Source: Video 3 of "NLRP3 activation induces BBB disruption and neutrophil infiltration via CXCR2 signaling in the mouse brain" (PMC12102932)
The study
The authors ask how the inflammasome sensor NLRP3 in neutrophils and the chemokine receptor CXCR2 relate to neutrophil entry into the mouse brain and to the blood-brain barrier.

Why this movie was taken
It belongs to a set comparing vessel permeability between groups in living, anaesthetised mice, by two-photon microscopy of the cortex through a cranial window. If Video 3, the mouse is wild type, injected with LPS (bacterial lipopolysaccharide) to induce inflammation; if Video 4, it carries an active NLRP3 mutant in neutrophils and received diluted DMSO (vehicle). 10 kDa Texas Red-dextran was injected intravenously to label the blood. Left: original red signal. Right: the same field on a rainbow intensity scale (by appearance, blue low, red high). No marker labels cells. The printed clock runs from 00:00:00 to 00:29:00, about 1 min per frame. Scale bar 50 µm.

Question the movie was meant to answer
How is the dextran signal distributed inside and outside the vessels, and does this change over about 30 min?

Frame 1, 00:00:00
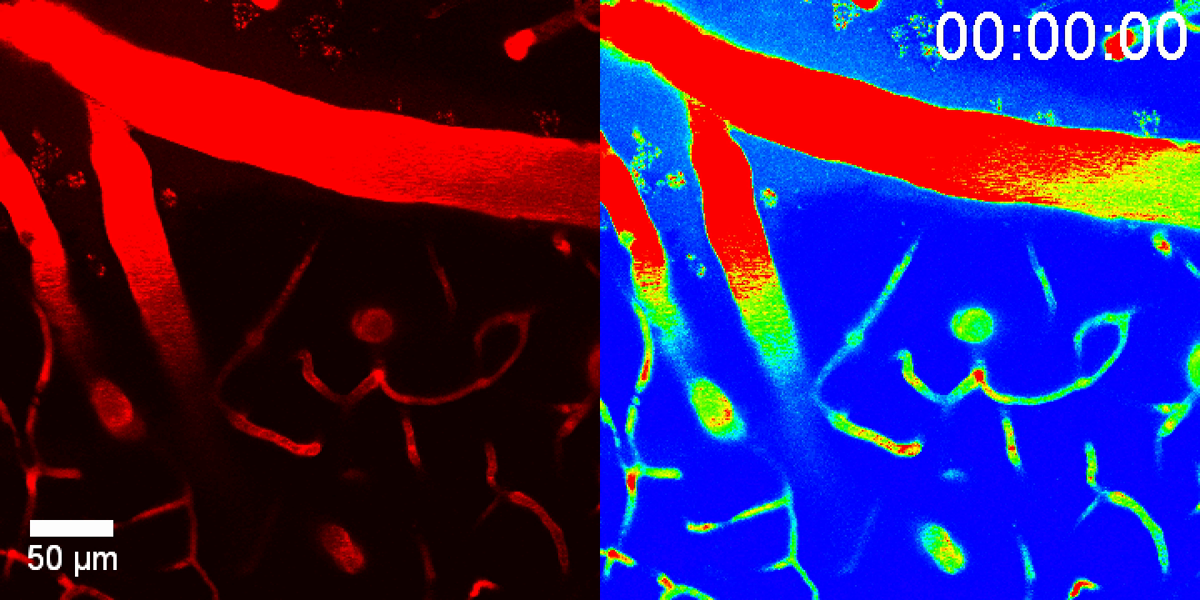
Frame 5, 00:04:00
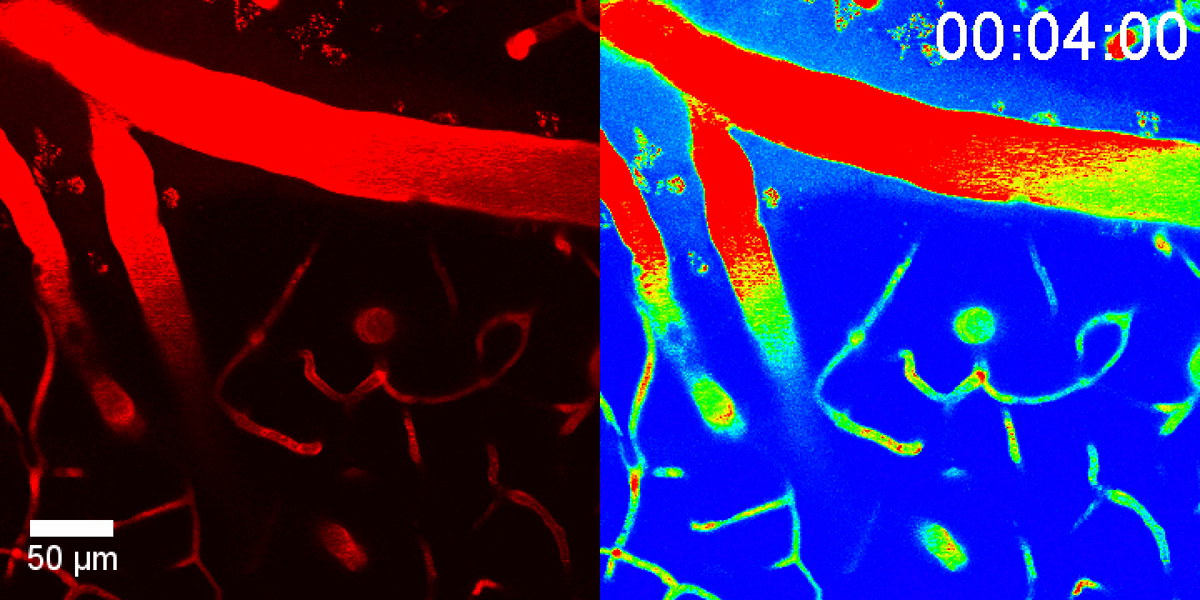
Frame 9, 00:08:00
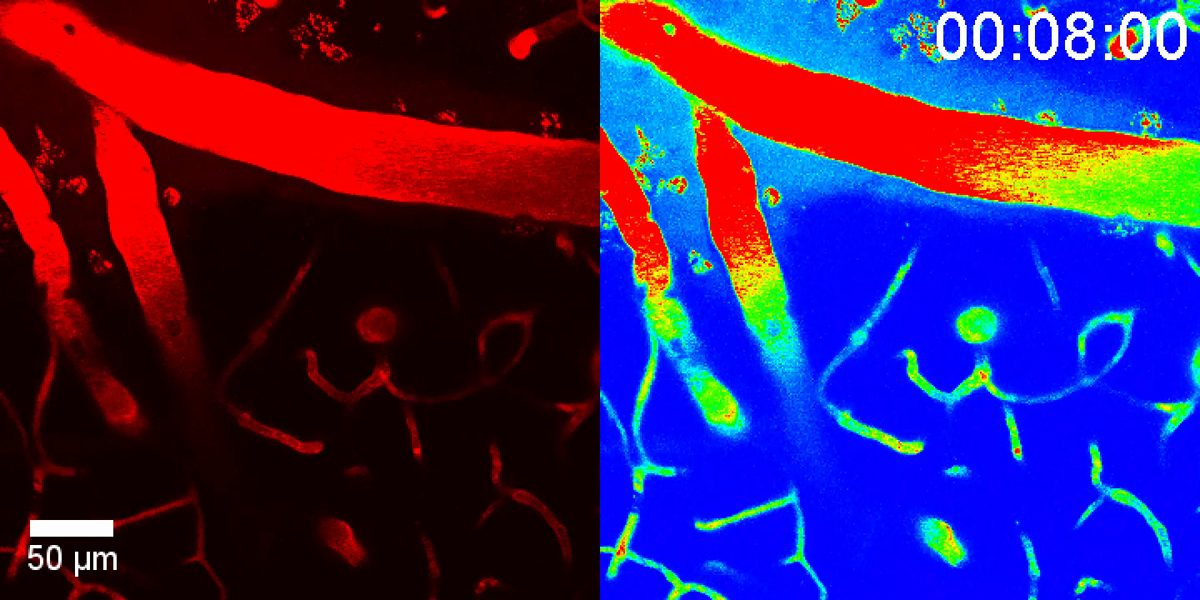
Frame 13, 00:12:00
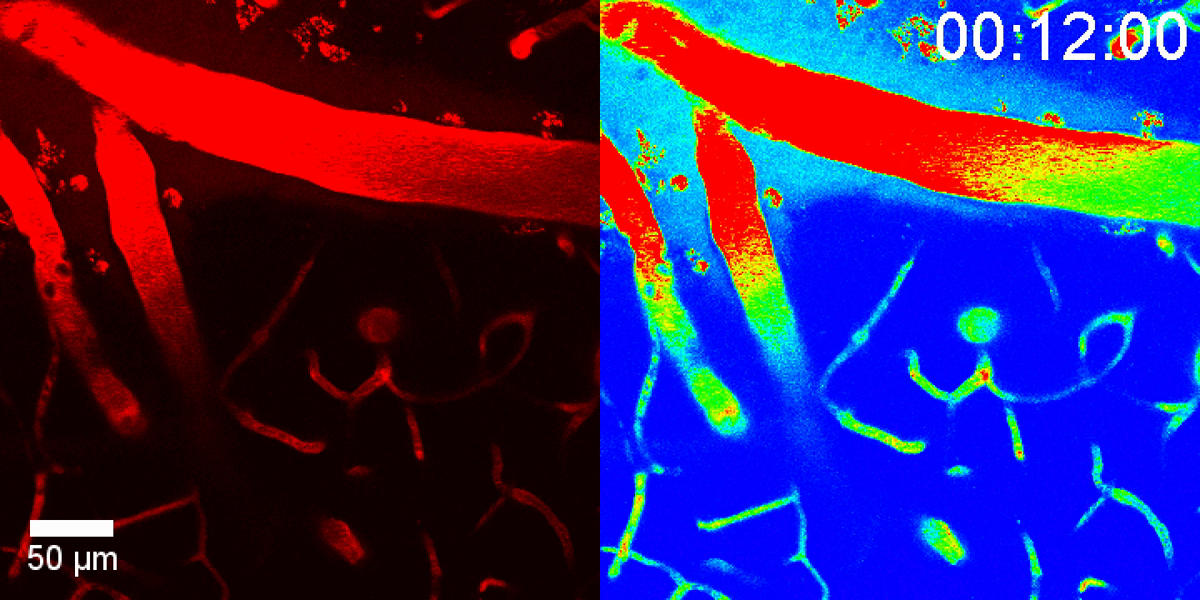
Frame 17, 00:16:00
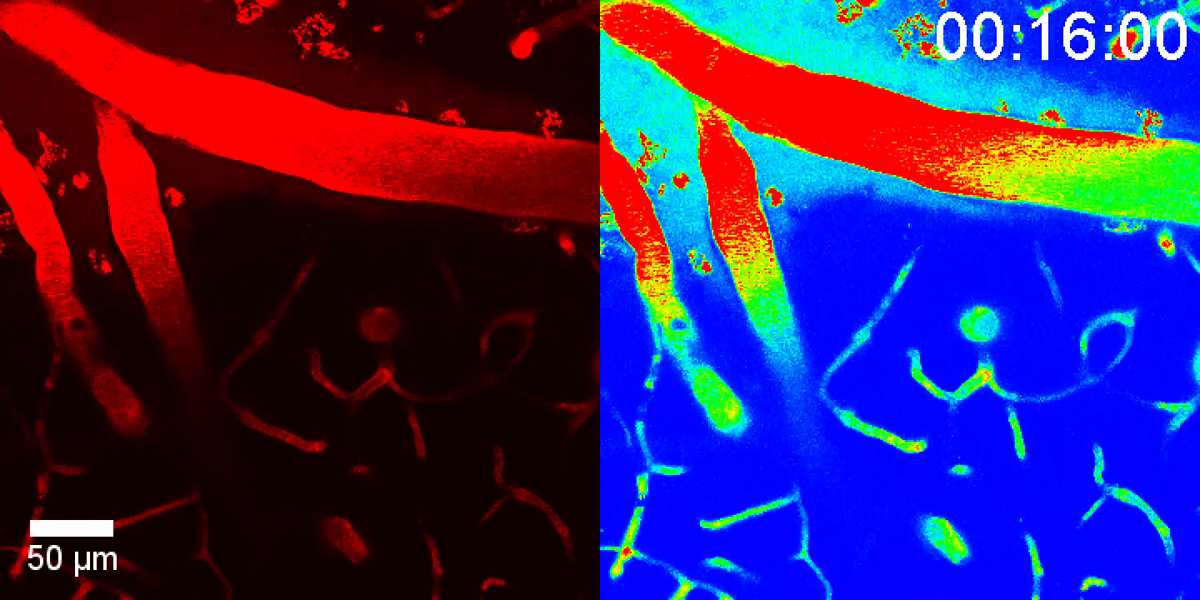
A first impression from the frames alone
Perivascular granular cells load with tracer while plasma dims, and compartments within them fill at different rates. Seen: individual cells go from separate speckles to nearly uniform, saturated bodies while unsaturated plasma dims. The cell between the venule and the branch keeps a dark centre late on, as an unstained nucleus would. A spiky, branched cell stays granular longer than its rounder neighbours. Known: border macrophages take up fluid-borne material by endocytosis. Inference: macrophages are concentrating leaked dextran within minutes, with different rates between cells. They may act as a sink that limits spread and helps the haze level off. Drift and display saturation could exaggerate the rise, and autofluorescence may account for the first speckles.

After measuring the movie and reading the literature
Vessel-side cells probably take up leaked dye
In one inflamed mouse brain, speckled cells that stay beside surface blood vessels (6 of 13 followed gave a clean rise) become brighter over 29 minutes while the dye in the blood fades, most likely because they take up dye that has leaked out.

What is missing first. No cell is labelled, there is no frame before injection, no z-stack and no uptake blocker. Cause and cell identity are therefore inferred, from one mouse per condition.

What is seen. The field is the LPS-treated wild type of Fig. 2B. Beside the venule, its neighbour branch and the large vessel sit bodies that begin as groups of speckles and become brighter and more continuous. I followed 13. Six gave a clean rise in signal net of local haze, 3.6- to 13-fold, rho 0.98-0.99 (the pair H). Two round cells rose only 1.2- and about 1.5-fold and then levelled, with 29-46% of their pixels clipped; one has rho of only 0.19. Five could not be measured reliably, including the spiky cell. Plasma meanwhile fell 36-44%, so the six did not brighten with the blood.

Drift. The field shifts about 8 px, and the parenchyma changes focus. My top-region estimate of 0.5 px or less is probably too low, since most tracked cells shifted 3-10 px. The cells move with the field, but focal change may inflate some rises.

Rates. Recorded courses differ: half-rise at 3-4 min in the clipped round cells, 13-20 min in others. Clipping and different starting brightness prevent any claim of different intrinsic uptake. Uneven filling within a cell is seen clearly in one, the triangular cell, and was not measured.

Other movies. By eye, bodies brighten in 2 of 4: the active mutant with PBS and the CXCR2-antagonist movie. The control shows no clear loading, at another depth. The spot measure does not discriminate well: the hazy DMSO movie scores the same 71% rising as the antagonist movie.

Explanation. Uptake of escaped dextran by border macrophages or similar scavengers is most likely (about 80% uptake, 70% macrophages). Leptomeningeal lymphatic endothelial cells also contain 10 kDa dextran in mouse. The sink role is unsupported: no clear haze depletion around five cells, although the test is weak.

Paper and literature. The cells are visible in Figs 2B, 5C and S1 but are unmentioned in the passages and legends read. Nearest known: perivascular macrophages hold 10 kDa dextran 10 min after ventricular injection (PMC9712536). What is left as new is the live minute-scale course with dye from the blood.

Verdict. The brightening is real in six measured bodies and is an ordinary kind of behaviour. The antagonist movie is a lead only.

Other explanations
Mechanism (against about 80% for uptake): 
1) Focal drift plus display clipping as the main cause, ~10%. For: real focal change in parenchyma, cells shift 3-14 px, top-region drift probably underestimated; cell I enters the frame. Against: six bodies at separate places rise together 3.6-13x while nearby vessels dim. Needs z-stacks. 
2) Passive binding of dye to damaged cells or debris, ~6%. Against: separate speckles that grow, with an excluded centre. Needs an uptake blocker. 
3) Autofluorescent granules only, ~4%. May explain part of frame-1 speckles; does not explain the rise. Needs pre-injection frames. 
Identity (separate axis, against about 70% macrophages): leptomeningeal lymphatic endothelial cells ~12% (they contain 10 kDa dextran in mouse, PMC6989586); infiltrated neutrophils ~6% (LPS recruits them; against: large, about 12-30 um by eye, and fixed in place for 29 min); other stromal or mural cells ~12%.

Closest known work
NEAREST: PMC9712536 (opened, passages): 10 kDa dextran injected into the mouse ventricle is inside Lyve1+ perivascular macrophages 10 min later. Same dye size, cell position and time scale; differs in CSF route, fixed tissue, no time course per cell, no inflammation. LEFT AS NEW: only the live minute-scale course, in one mouse, with dye given by blood. 
PMC9259669 (opened, passages): Texas Red tracer from CSF in ED1+ macrophages of periarteriolar spaces at 30 min, varying with type of space; fixed tissue, CSF route. 
PMC5423774 (opened, passages): cites Mato, mammalian fluorescent granular perithelial cells take horseradish peroxidase, ferritin and ink into vacuoles; its own data are zebrafish. 
PMC6989586 (opened, passages): mouse leptomeningeal lymphatic endothelial cells contain 10 kDa dextran 60 min after CSF infusion; rival identity. 
PMC13171100 (opened, passages): live two-photon of meningeal macrophages; i.v. dextran only as vessel label. 
PMC7753044 (opened, passages): LPS two-photon study with 70 kDa dextran as vessel label; passages returned do not report loaded cells. 
PMC6083589 (not opened; abstract only): border macrophages promote leakage after stroke.

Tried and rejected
Sink halo test: no clear halo, but a weak test and B rises outward near vessels. First vessel mask swallowed wall cells D, E, F, I, J; second mask recovered E and I but lost H late. Component counting: fails on the main movie (21 -> 14; total 46 -> 36, rho -0.08) because large granular cells exceed its size limit and capillary pieces are counted, so its counts elsewhere (PBS mutant 7 -> 42, antagonist 11 -> 49, control 10 -> 19, DMSO 14 -> 22) are not used as evidence. Round-spot tracking: PBS mutant 88% of 49 rising (3.9x), antagonist 71% of 45 (1.8x), DMSO 71% of 31 (2.6x), control 8% of 12 (0.75x); selected on late frames, so biased to risers; control spots are mainly capillary sections; DMSO by eye is mottled haze and capillary pieces. Control absence therefore rests on the eye, at a different depth and display scale. Cell I 44x rejected as entry into the frame.

